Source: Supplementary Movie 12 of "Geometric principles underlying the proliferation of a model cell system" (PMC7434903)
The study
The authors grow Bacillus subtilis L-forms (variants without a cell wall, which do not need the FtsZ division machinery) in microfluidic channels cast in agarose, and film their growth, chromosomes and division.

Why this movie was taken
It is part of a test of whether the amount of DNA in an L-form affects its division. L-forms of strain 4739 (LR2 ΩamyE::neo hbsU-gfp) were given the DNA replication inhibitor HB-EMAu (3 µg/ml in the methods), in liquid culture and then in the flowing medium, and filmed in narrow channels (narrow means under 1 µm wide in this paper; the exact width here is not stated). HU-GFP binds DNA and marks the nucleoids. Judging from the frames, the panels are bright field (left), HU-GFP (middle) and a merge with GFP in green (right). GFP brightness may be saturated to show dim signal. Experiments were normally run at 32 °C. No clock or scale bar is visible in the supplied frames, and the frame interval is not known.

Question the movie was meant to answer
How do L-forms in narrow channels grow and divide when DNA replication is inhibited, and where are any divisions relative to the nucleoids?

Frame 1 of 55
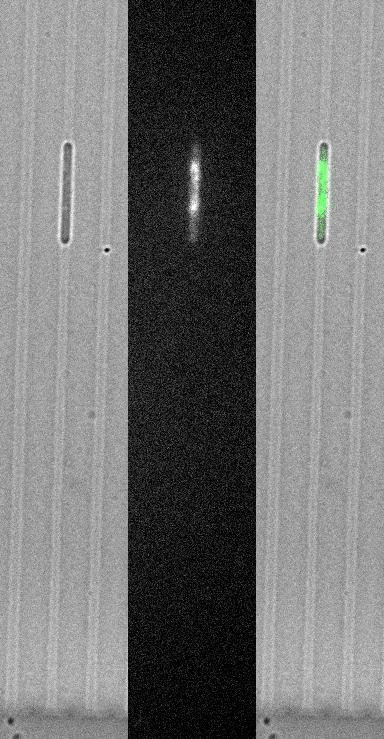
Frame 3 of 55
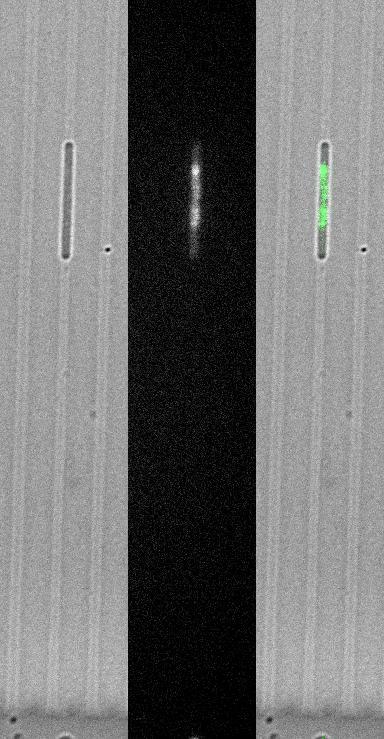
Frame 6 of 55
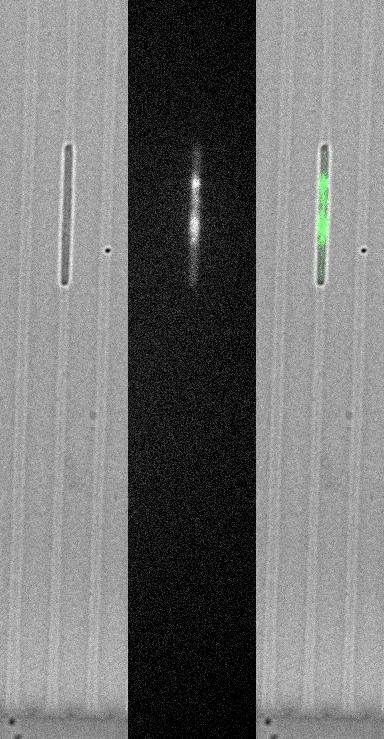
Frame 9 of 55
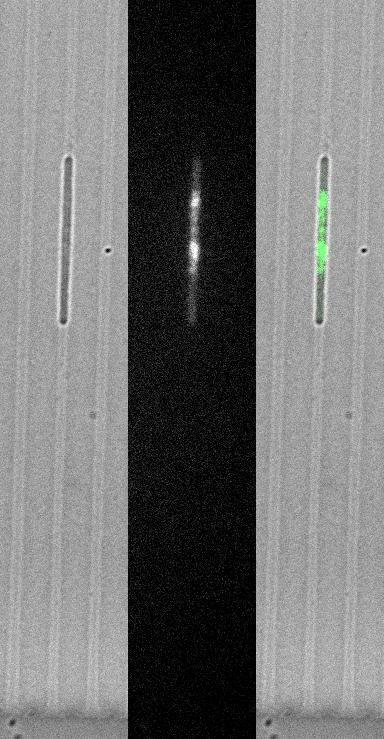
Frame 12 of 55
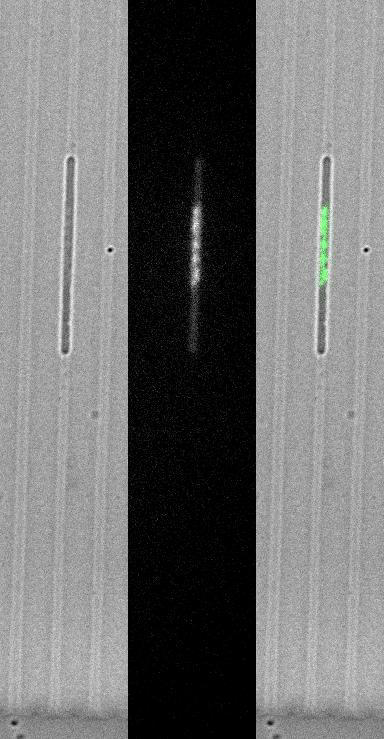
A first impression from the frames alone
Growth per frame levels off instead of scaling with cell length, then stalls while the DNA stays limited. Frames: rough contact-sheet lengths give a gain of about 6% of cell length per frame early (frames 1-9) and 3-4% later (frames 21-33). The absolute extension per frame stays roughly similar from about frame 6 to frame 33, even after the cuts shorten the cell. It then nearly stops in frames 36-41, resumes briefly by frame 44, and is lost by about frame 50. The released DNA-poor pieces show little clear growth. Established: with replication blocked, biosynthesis can become limited by DNA template, so growth moves from exponential-like toward linear; this has been described in walled bacteria. Inference: extension here may follow the amount of DNA rather than membrane area or volume, and the decline may reflect dilution of the genome. Drug toxicity, nutrient supply, photodamage and unequal frame spacing are alternatives.

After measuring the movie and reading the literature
Drug-treated L-form slows; DNA shortage is unproven
One wall-less bacterium with DNA copying blocked lengthened ever more slowly for its size and then stopped; because it grew about 18 times slower late than early at nearly the same length and with similar visible DNA, dilution of the DNA alone does not explain the stop, but the cause was not tested.

The cause of this slowdown could not be tested: no DNA measurement, wash-out or no-light control exists, and the untreated control ends at 85-100 min, before the stall.

What is seen is one Bacillus subtilis L-form with replication blocked. A straightened kymograph with small bead drift gives extension rising from 8.0 to 11.5 pixels per 3-minute frame by frame 19, about 9 through frame 32, 2.9 at frames 32-35, 0.6 at frames 36-41, a partial return to 3.6 by frame 47, then none. Relative rate falls from 6.6% to 3.6% to 0.3% per frame. So the slowdown is real, but absolute growth was not flat and the collapse began before the third cut. Frame timing is not the cause.

The first reader proposed that extension follows DNA and that its decline reflects dilution. In this one cell, the stall does not fit that. Because DNA-poor ends are repeatedly cut off, similar lengths recur: at mean lengths of 242, 240 and 223 pixels the cell grows 11.7, 8.8 and 0.64 pixels per frame with 3-5 nucleoid lumps throughout. A constant, active genome should give a steady rate. The nucleoids do become more compact, so a less active template remains possible.

Movie 13, same strain and drug, gives mixed evidence. All three cells fit a single exponential better than a line over 40 frames, doubling in about 55-63 min, close to two untreated lineages at 45-54 min and the paper's 55 min. But one of the three declines gradually from the start, as Movie 12 does, and one DNA-free piece stops lengthening while its parent continues. Both fit a DNA effect. The two uncut cells later slow over the same period at different lengths, which suggests a shared clock or environment; their DNA was not measured. In Movie 12 itself, pieces lengthened by 2-3 pixels or not at all, too little to decide.

Best reading, about 55%: loss of growth capacity with time, from drug, light, medium or surroundings. A local contribution is possible, since a rounded cell sits at the channel mouth from frame 30, two frames before the drop, yet growth partly recovers with it still there. Genome limitation may add to the early levelling (40%), as established in walled E. coli (PMC11666246).

The source shows this cell in Fig. 5e and another inhibited cell in Fig. 6b; I found no discussion of slowing in the passages read. The Supplementary Fig. 5 image was not opened. What is left as new is small.

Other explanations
(a) Genome-template limitation. For: near-constant 9-11 px/frame over f6-32; relative rate falls before any cut; Movie 13 cell 0 early decline and its non-growing piece. Against: the stall at matched length (1 cell); 2 of 3 Movie 13 cells show little early decline, though green nucleoid length increased there (17 to 45, 7 to 23, 14 to 40 rows by f41), so replication may not have been fully blocked. As contributor to the early levelling 40%; as sole cause of the stall 10%.
(b) Clogged channel mouth. For: a rounded cell sits at the mouth from f30 (others join), growth drops from f32, piece 3 stops at about 450-500 px. Against: partial recovery at f41-47 with the mouth occupied; Movie 13 cells slow with no plug seen. One event; contributor 25%.
(c) Photodamage or oxidative damage: no no-light control; untested. 25%.
(d) Drug toxicity other than template loss: untested. 25%.
(e) Uneven frame interval: legend says 3 min, and Fig. 5e labels agree with the frames. 3%.
(f) Loss of length by cutting: rate falls at matched length. 5% for the stall.
(g) Focus or thresholding: wall contrast stable, thresholds agree in the stall windows. 2%.
Contributors can overlap, so these do not sum to one.

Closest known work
PMC11666246 (opened, passages): replication-arrested E. coli shows sub-exponential growth converging towards linear, attributed to genome dilution. Same: blocked replication, falling relative rate. Differs: walled, many cells, DNA quantified, no comparable stall at constant length in the passages read. Left as new: only that one L-form shows a similar gradual decline, cause untested.
PMC7434903 (source, opened).
Not opened, search listing only: PMC11019786 (B. subtilis translationally active after replication-initiation arrest), PMC4510147 (L-form growth limited by oxidative damage), PMC6206055 (theory of exponential versus limited growth).

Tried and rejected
DNA content from GFP: clipped and rescaled display. Linear-versus-exponential choice in short windows: not diagnostic, since an untreated lineage also favours linear over 10 frames (dAIC 7.6). Movie 11 as replicate: cells exit the field. First Movie 4 clustering failed on early background; redone by DNA leading edge, which does not measure poles and ends when cells leave the field. Movie 13: cell 0 after about f61, its f56-66 fit and a cell 1 dropout at f28 are segmentation failures; the f28 dropout stayed in the cell 1 fits and raises their residuals. Total lineage length could not be followed because pieces leave.

